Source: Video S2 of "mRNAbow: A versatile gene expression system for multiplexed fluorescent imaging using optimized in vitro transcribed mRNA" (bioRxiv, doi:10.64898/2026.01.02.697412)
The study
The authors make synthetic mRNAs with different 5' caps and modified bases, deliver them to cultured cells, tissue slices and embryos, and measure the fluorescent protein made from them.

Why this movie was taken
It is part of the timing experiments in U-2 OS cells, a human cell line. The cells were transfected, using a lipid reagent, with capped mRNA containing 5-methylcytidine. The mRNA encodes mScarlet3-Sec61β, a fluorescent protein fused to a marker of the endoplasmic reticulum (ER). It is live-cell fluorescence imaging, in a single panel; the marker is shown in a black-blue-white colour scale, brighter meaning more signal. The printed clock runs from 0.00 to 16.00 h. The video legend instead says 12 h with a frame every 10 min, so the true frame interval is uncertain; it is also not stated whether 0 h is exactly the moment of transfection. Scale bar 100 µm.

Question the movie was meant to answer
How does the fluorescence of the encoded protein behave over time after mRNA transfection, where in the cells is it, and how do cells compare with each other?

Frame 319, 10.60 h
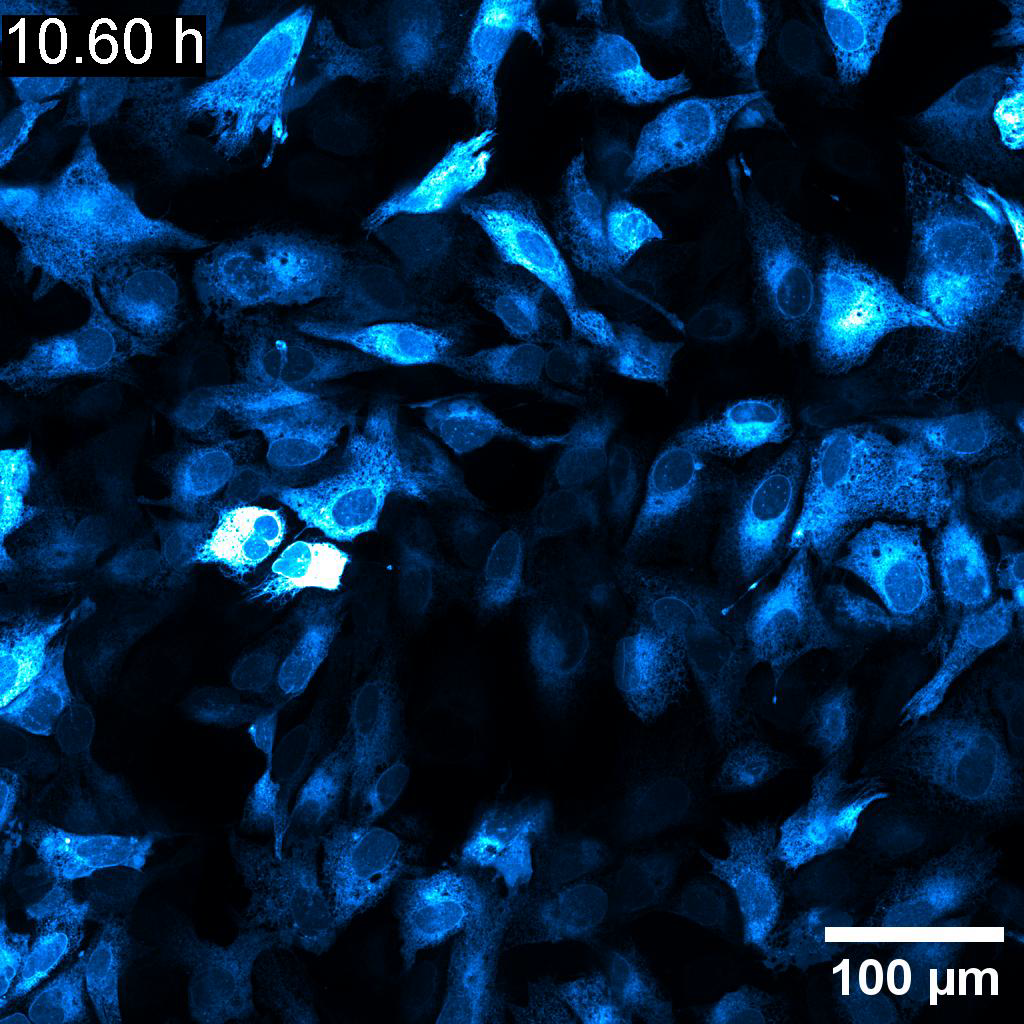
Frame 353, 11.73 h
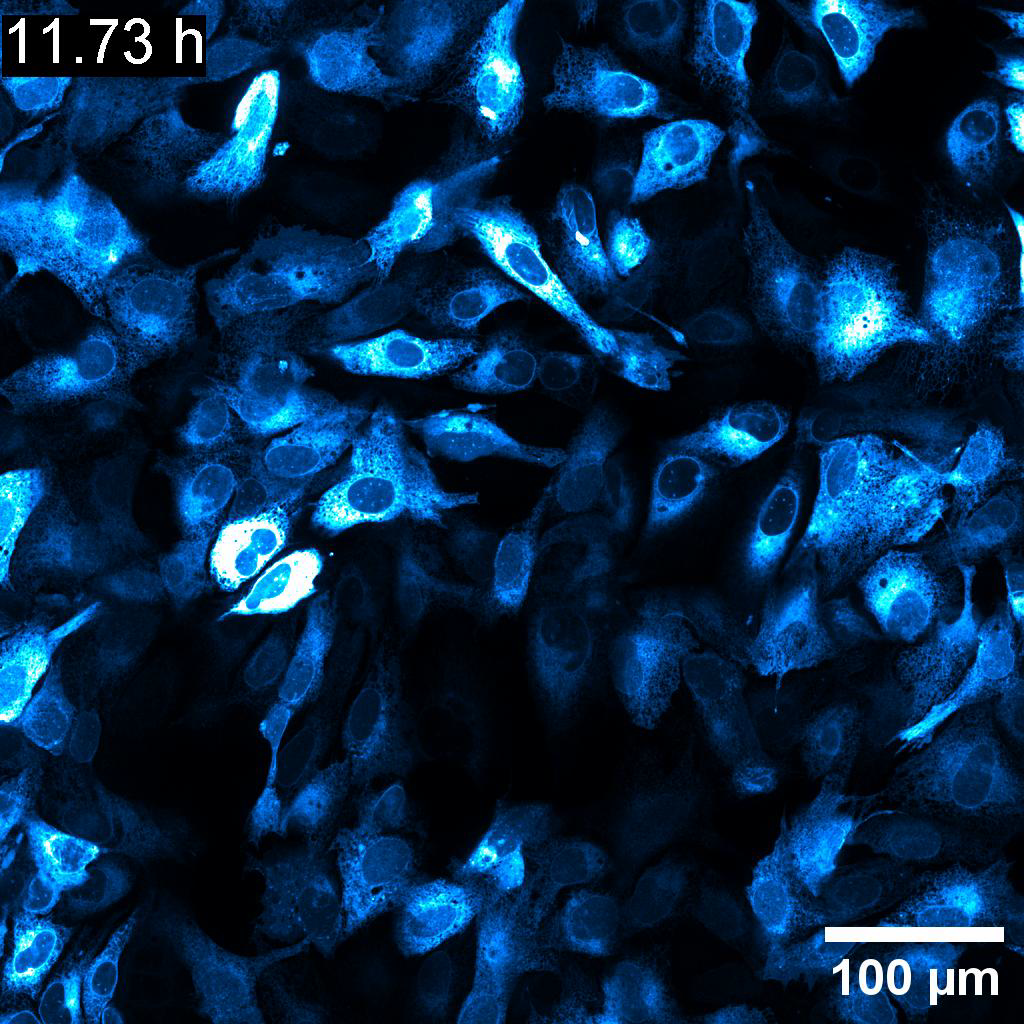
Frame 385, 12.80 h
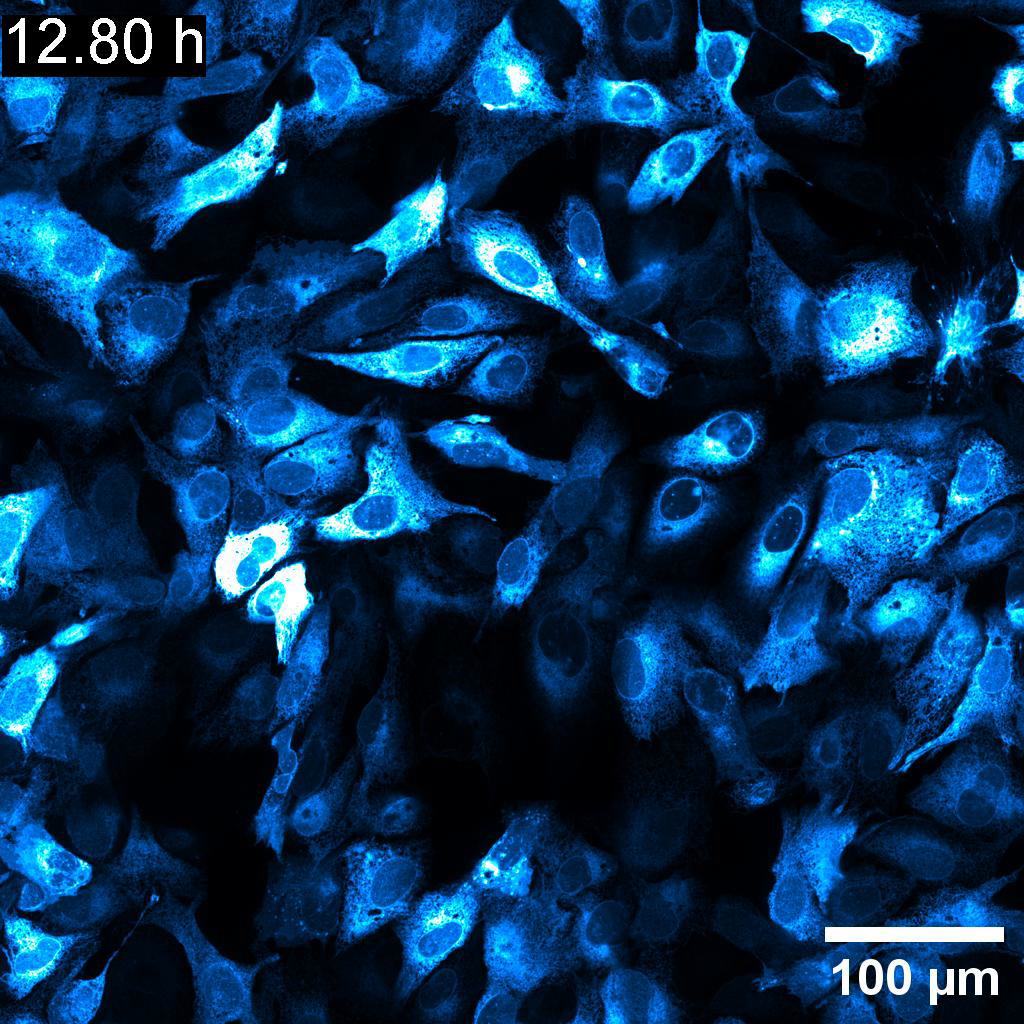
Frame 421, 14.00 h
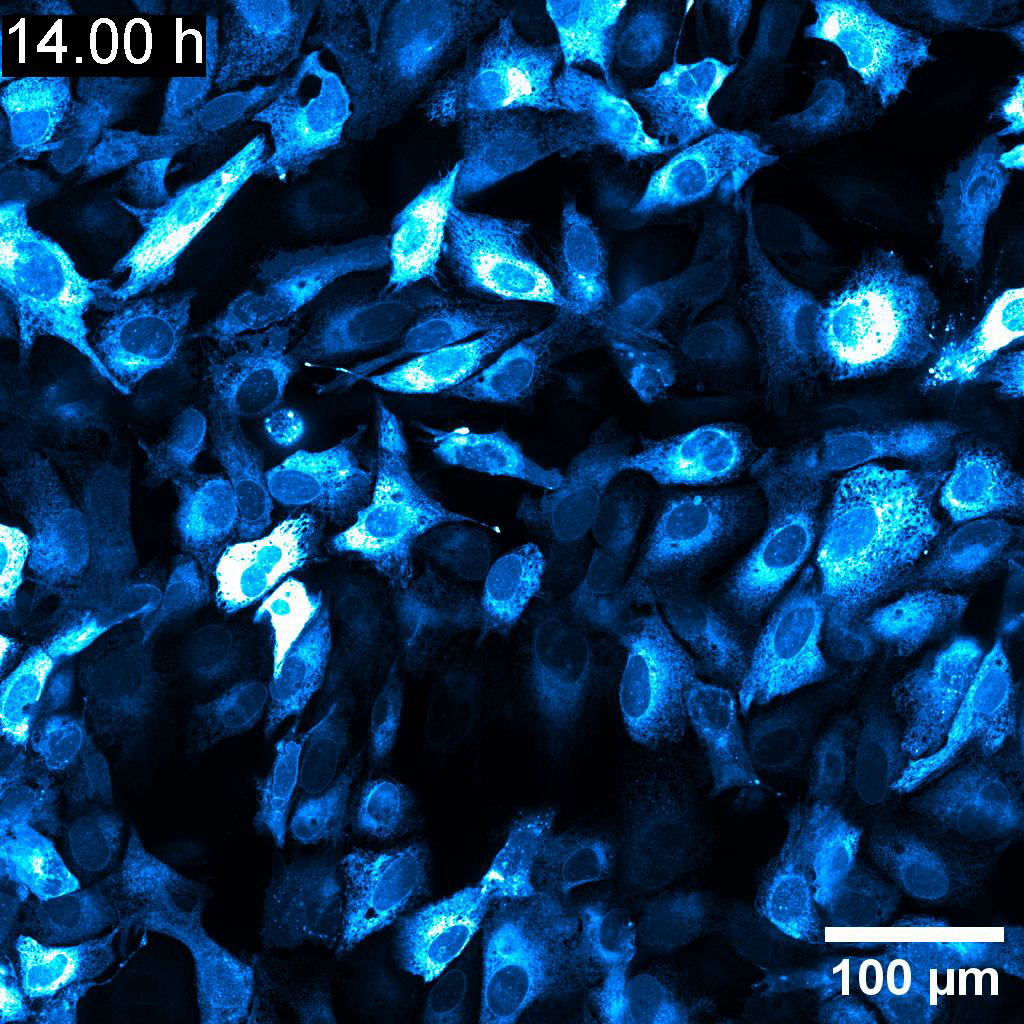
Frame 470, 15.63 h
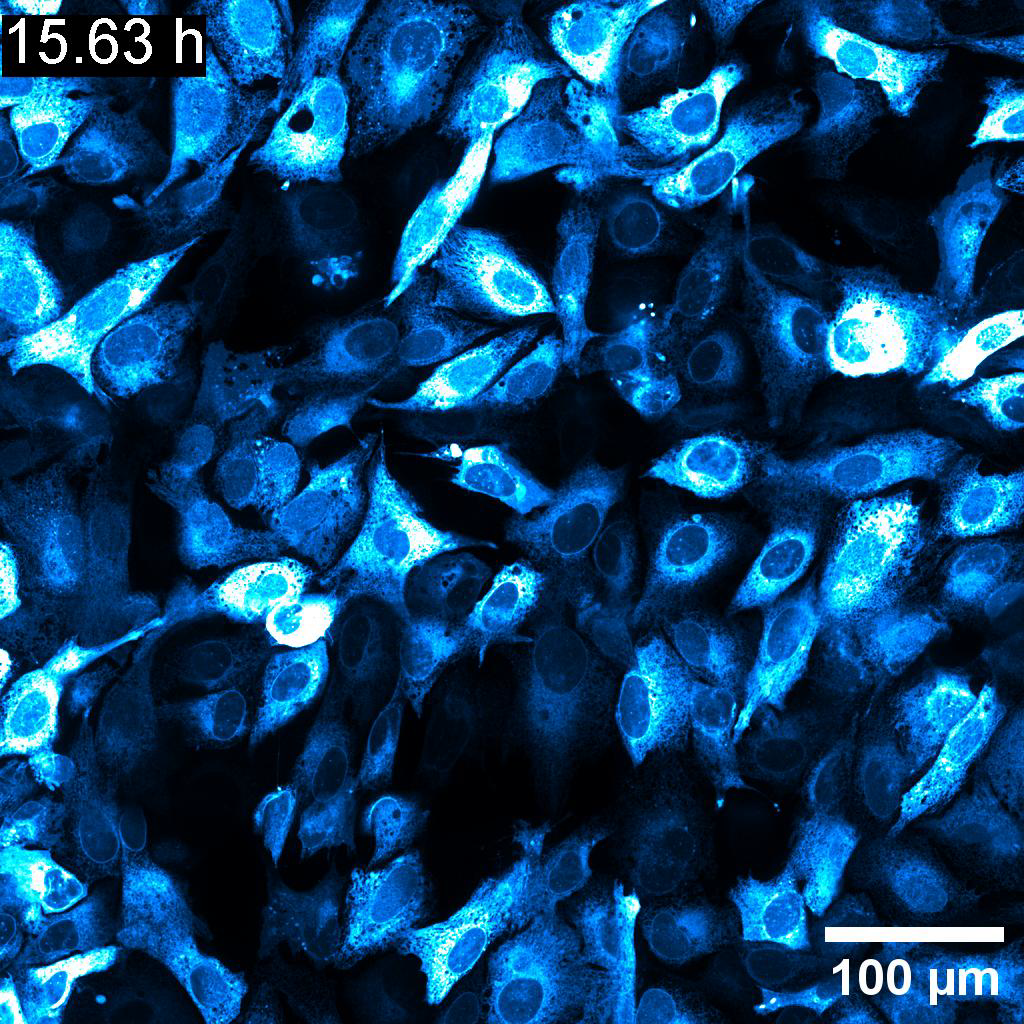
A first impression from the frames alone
The cell whose ER becomes full of round gaps at 9.6 h appears to be the cell that blebs and dies about 6 h later. Seen: at 9.60 h this cell's ER turns into a honeycomb around many round ER-free spaces. Most fade within about 1 h, but one round gap, a few µm wide with a bright ER collar, stays near the nucleus from about 10.5 h. It can be followed through the sampled frames to 15.5 h, just before the cell collapses into blebs. The notes describe the gaps and the death separately and do not link them. Inference: vacuolation (swollen endosomes, macropinosomes or dilated ER) may be early damage or stress that recovers only partly, with death much later. Known: ER or endosomal vacuolation can precede some forms of cell death. One cell cannot establish the link, and the neighbour of the large-nucleus cell also has gaps but survives to 16 h.

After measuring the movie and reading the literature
A briefly honeycombed cell later dies, link untested
One mRNA-transfected cell whose internal membrane network briefly turned into a honeycomb is the same cell that fragmented about six hours later, but most other cells with lasting holes survived and there are too few deaths to say whether the two events are linked.

What cannot be settled comes first. The honeycomb-to-death link rests on one cell. There is no complete count of gap-free cells at risk, no caspase reporter, no organelle marker and no lipid-only control. I therefore score the interpretation as undecided.

The observation itself holds. The cell whose endoplasmic reticulum (ER) became riddled with holes near 9.6 h is the cell that fragments near 15.6 h: tracking through frames 276-467 gave a median correlation of 0.991 with no break, and every-frame sheets agree. The lattice appears at frames 285-286, is sharpest at about 287-292 and relaxes by 306-312. Fine-texture contrast rises from 0.153 to 0.208 and returns to 0.155, while the rest of the field stays at 0.109-0.114, so the field did not simply refocus.

One detail needs correcting. The lasting gap is tracked from frame 272 to 466, so it precedes the honeycomb and is not its remnant. Collapse is sudden: intact at 466, shrinking at 467, fragmented at 468, blebs from 470. This resembles apoptosis by shape only.

The evidence on a link points both ways. Of 12 gap-bearing cells followed, 10 survive to the last frame, each tracked without a break. Only six of these were watched as long as the 179 frames between the target's honeycomb and its death, so the fairer figure is 2 collapses in 8. Two cells with a looser, spongy ER also survive, one followed for 274 frames and one for only 137. Against coincidence, two of the three clear collapses struck gap-bearing cells, which are a minority in a field of roughly 100 (a rough by-eye figure). The second is the large-nucleus cell, which also had a loose peripheral ER network before contracting. The third, a left-edge cell, had no long gap detected. Without the target, which was chosen because it died, this leaning is weak.

The paper uses the movie for expression timing. Fig 3 shows low-magnification stills, and the passages, figures and supplements I examined mention neither gaps nor deaths in this experiment. Nearest in print is drug-induced paraptosis, in which Sec61b outlines vacuoles before death; lipofection-induced, caspase-dependent death is also known. What remains is one cell with a reversible lattice and a late blebbing death.

My best reading is coincidence, at about even odds, with shared stress as the main rival. What fills the gaps and why the lattice forms are untested. Hours follow the printed clock, as the true interval is uncertain.

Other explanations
1) Shared upstream stress, e.g. heavy lipoplex load, giving both vacuoles and death: about 25%. For: 2 of 3 collapses in gap-bearing cells. Against: target is only moderately bright and brighter cells live; lipoplex is not labelled. 2) Vacuolation as early damage that itself leads to late death (first reader): about 20%. For: right order in 1 cell; lipofection-induced, caspase-dependent death is known (PMC10711006). Against: long normal-looking interval; gaps precede the lattice; 10 of 12 gap-bearing cells live. 3) Focus, height or display artefact making the lattice: about 4%; field sharpness flat while the cell changes, but a local height change may add to visibility. 4) Identity swap: under 1%. 5) Classical paraptosis or methuosis is a form of 2 and fits poorly: vacuolation reverses here and death is by shrinkage and blebbing; inferred from shape only.

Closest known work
Nearest: PMC6385239 (opened by passages): in GFP-Sec61b cells gambogic acid turns reticular ER into rings round ER-derived vacuoles before paraptotic death. Same: Sec61b-outlined vacuoles before death. Differs: drug, progressive, fills the cell. PMC10711006 (opened by passages): plasmid lipofection lowers viability and caspase inhibition rescues it; bulk counts, no vacuole history. PMC9267113 (opened by passages): methuosis; states vacuolization can be transient or irreversible and that vacuolation deaths lack the shrinkage typical of apoptosis. PMC6019657 (search abstract only): Sec61b overexpression with small tags bundles ER, an RFP tag does not. Left as new: one cell, after mRNA lipofection, with a reversible ER lattice and an abrupt blebbing death 179 frames later; not a tested rule.

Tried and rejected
Two scripts returned nothing; rerun as checks. Hole-density hot spots were mostly clefts, image edges or loose ER, and its values in the target also rose later, so it was not used to call honeycombs. Area fell from about 11,500 px (f282) to 9,460 px (f286) but returned to 11,270 px at f289 and jumps when neighbours touch, so contraction is not established. Several of the 29 dark-spot tracks are clefts (#9, #10, #13, #15, #17); #18-24 and #26-28 were not checked. The large vacuole cell is counted only from f390, since my earlier crops may show another cell. A vesicle-filled cell at (295,425), f415, rounds and gives two bodies, probably division. A faint round body at (800,60), f456-480, is undecided and not counted as death. My first filing put coincidence at 70% and the causal reading as unsupported; the count of collapses did not justify that.

